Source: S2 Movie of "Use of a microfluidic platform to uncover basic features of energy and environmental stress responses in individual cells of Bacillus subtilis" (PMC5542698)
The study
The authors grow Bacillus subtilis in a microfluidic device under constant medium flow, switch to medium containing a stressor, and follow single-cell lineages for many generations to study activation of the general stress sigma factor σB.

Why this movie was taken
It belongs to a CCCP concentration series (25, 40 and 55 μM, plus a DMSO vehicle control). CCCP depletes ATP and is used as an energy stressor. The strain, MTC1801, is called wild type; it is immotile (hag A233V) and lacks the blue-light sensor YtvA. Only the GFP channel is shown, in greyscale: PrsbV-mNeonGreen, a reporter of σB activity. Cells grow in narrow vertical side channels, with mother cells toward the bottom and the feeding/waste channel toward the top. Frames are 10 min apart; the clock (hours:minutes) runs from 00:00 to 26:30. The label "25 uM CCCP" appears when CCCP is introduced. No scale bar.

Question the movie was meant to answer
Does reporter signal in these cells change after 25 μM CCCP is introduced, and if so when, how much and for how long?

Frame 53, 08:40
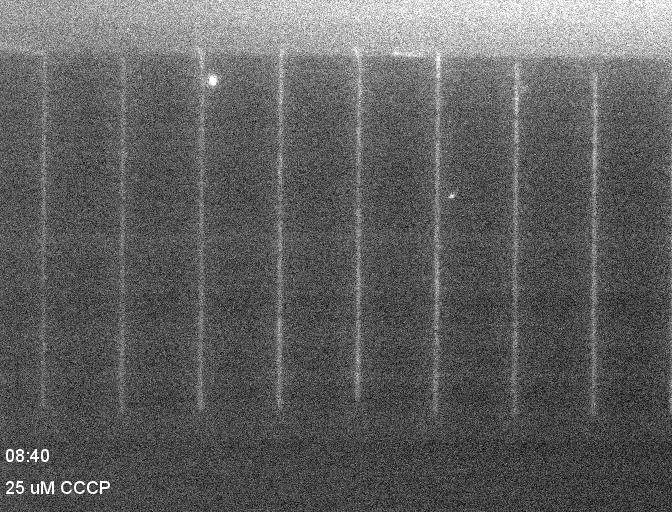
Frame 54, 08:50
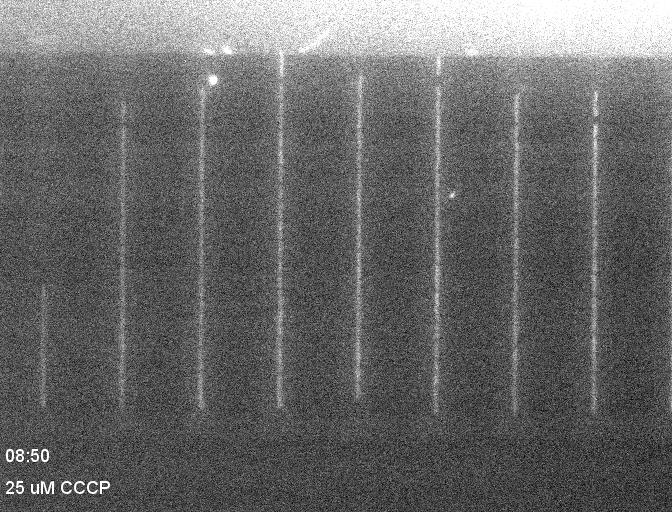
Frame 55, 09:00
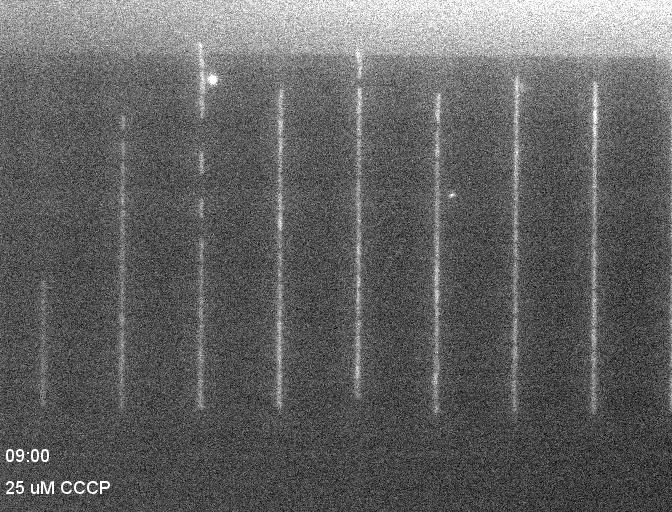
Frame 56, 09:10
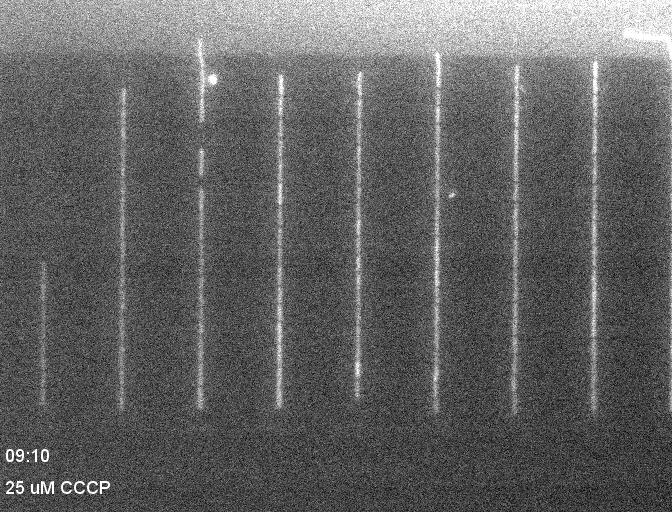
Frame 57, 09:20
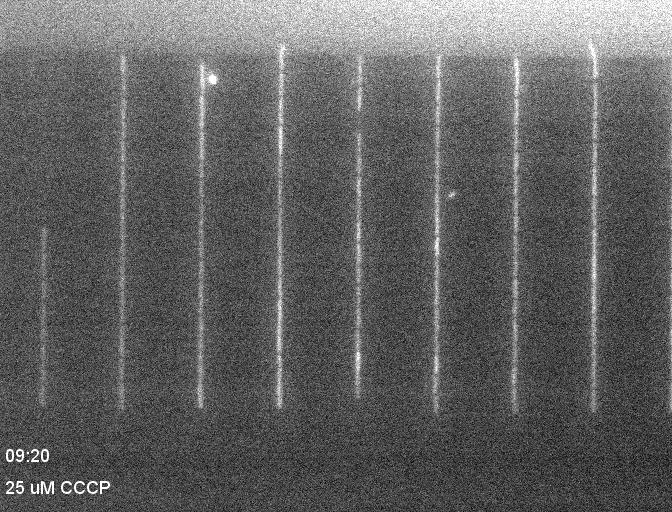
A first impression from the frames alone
One shared σB pulse coincides with near growth arrest, then self-terminates with CCCP still labelled. From the notes' measurements, PrsbV-mNeonGreen rises from about 1.6 to 3 times its early level between 08:40 and 09:10 in every lineage and is near 1.1 times by 10:40. Growth almost stops at 08:50-09:00 and recovers to a doubling time near 25 min. The last part of the rise occurs while growth resumes, so undiluted accumulation alone cannot explain it and promoter activity must increase. No second shared rise occurs up to 26:30. Inference: either energy status adapts quickly or the σB circuit shuts itself off, and growth recovery favours energy adaptation or a falling effective dose.

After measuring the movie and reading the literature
Bacterial stress pulses accompany brief shared growth stalls
In all three movies of normal bacteria given the energy poison CCCP, a shared stress-reporter peak came with a brief growth stall and both faded while the poison was still labelled as flowing; whether the controls also stalled could not be measured.

Two tests that the mechanism needs could not be run: there is no energy or drug readout, and growth in the DMSO and ΔrsbP movies is unreadable. What follows is a coincidence seen in wild-type CCCP movies, with an inferred cause.

In the 25 μM movie, 8 of 8 lineages brighten together. Reporter rises from 1.8 to 3.1 times its early level between 08:40 and 09:10 and is near 1.1 by 10:50, with no second shared rise. Growth, pooled over lanes, falls from 0.19 to 0.04 per 10 min for about two intervals and returns to about 0.27. One partly emptied lane confirms the recovery directly. Lane width and a reference spot exclude focus and large lamp changes.

Stopped dilution explains about 40% of this rise; the rest needs a short burst of synthesis. The burst is not simply aligned with the stall: promoter activity is at baseline in its deepest interval and highest in the next one. Fluorophore maturation may account for that delay.

This movie is not a clean step. Growth had slowed and reporter nearly doubled before CCCP should have acted, the pulse starts 90 min after the label, and a feed-channel flash with cell loss coincides with it. The published average lacks that climb. A flow disturbance may have contributed.

Stall and pulse also occur at 40 and 55 μM, 3 of 3 wild-type CCCP movies. DMSO and ΔrsbP show no comparable reporter pulse. Across the three movies, 4 of 5 shared peaks have a clear stall and the fifth a one-interval dip. At 55 μM the second reporter rise starts as growth is only beginning to slow, so order is unresolved, and stalls without peaks could escape the method.

The paper already reports the transient, RsbP-dependent pulse and the extra 55 μM peaks, which it suggests may enhance protection. I found no growth stall there; its ten-frame division-time averages show no lengthening at the switch. What is new is the coincidence with growth stalls, which suggests that σB may follow a repeated insult at 55 μM. That rests on one movie. Circuit feedback can also end a pulse, and E. coli can grow normally in CCCP, so energy recovery, lower effective dose and circuit shut-off remain unseparated.

Deciding tests: per-frame growth of ΔrsbP from the mNeptune channel, an ATP sensor, and a tracer dye in the CCCP medium.

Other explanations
1. σB circuit self-shut-off through negative feedback (model in PMC5207722). For: pulse ends with CCCP still labelled, and feedback can do this under constant input. Against: does not itself explain growth recovery; circuit re-fires at 55 μM. As sole cause about 15%; as contributor likely; not tested.
2. Flow or delivery disturbance. For: in the 25 μM movie growth slows and reporter nearly doubles over hours before the label, the pulse begins 90 min after the label although transit is about 50 min, and the feed channel flashes with cell loss at frame 54. Against: 40 and 55 μM baselines are flat and rise 30-40 min after the label; DMSO shows no pulse; a larger feed flash in ΔrsbP at frame 51 (253) gave at most a small blip. About 30% as a substantial contributor at 25 μM; open for the repeat stalls at 55 μM. No flow tracer.
3. Stalled dilution alone: rejected in 3 of 3 first pulses; explains about 20-40%.
4. Stall caused by σB activation. The paper attributes slower growth under ethanol stress to the burden of the response. Against: recovery begins while reporter is still at its peak. Not excluded, because fluorophore maturation delays the signal and ΔrsbP growth is unreadable. About 15%.
5. Focus, lamp or saturation: rejected beyond about 10%.

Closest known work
Nearest: PMC5542698 (source, opened). Same: the pulse, its end under continued CCCP, RsbP dependence, extra peaks at 55 μM. Left as new: frame-resolved growth stalls coinciding with the peaks, and the share of the rise due to stalled dilution.
PMC5207722 (opened, passages): model in which negative feedback ends a σB pulse under a constant phosphatase step; the self-shut-off rival; not a growth measurement under CCCP.
PMC10431680 (opened, passages): model of single versus stochastic σB pulsing, cites the source for the energy single pulse; no growth stall in passages read.
PMC8406135 (opened, passages): single E. coli in 50 μM CCCP either do not grow or grow at the untreated rate, dependent on efflux. Same: normal growth possible under CCCP. Differs: split between cells, no shared brief stall, no σB.
PMC6297224 (opened, passages): E. coli RpoS pulses coupled to slow growth and dilution. Same kind of coupling; differs: spontaneous, per lineage.
PMC9765535 (opened, passages): transient synchronous σB response to environmental stressors; doses said not to affect growth substantially.

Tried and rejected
Growth in DMSO and ΔrsbP by pattern stretch: bootstrap ranges mostly span the search window, not usable. Column-top retraction as a substitute: gave large gaps in ΔrsbP that the frames contradict, columns being filled to the mouth; discarded for all movies. Focus, saturation and large lamp change: rejected. Stalled dilution alone: rejected. "Stall precedes pulse" as a general rule: dropped, order not resolved at 40 μM or in the second 55 μM event. Dose scaling of promoter activity: not claimed; one movie per dose, 10 min sampling, and single-interval values jump (40 μM: 16.2, 2.1, 9.5).

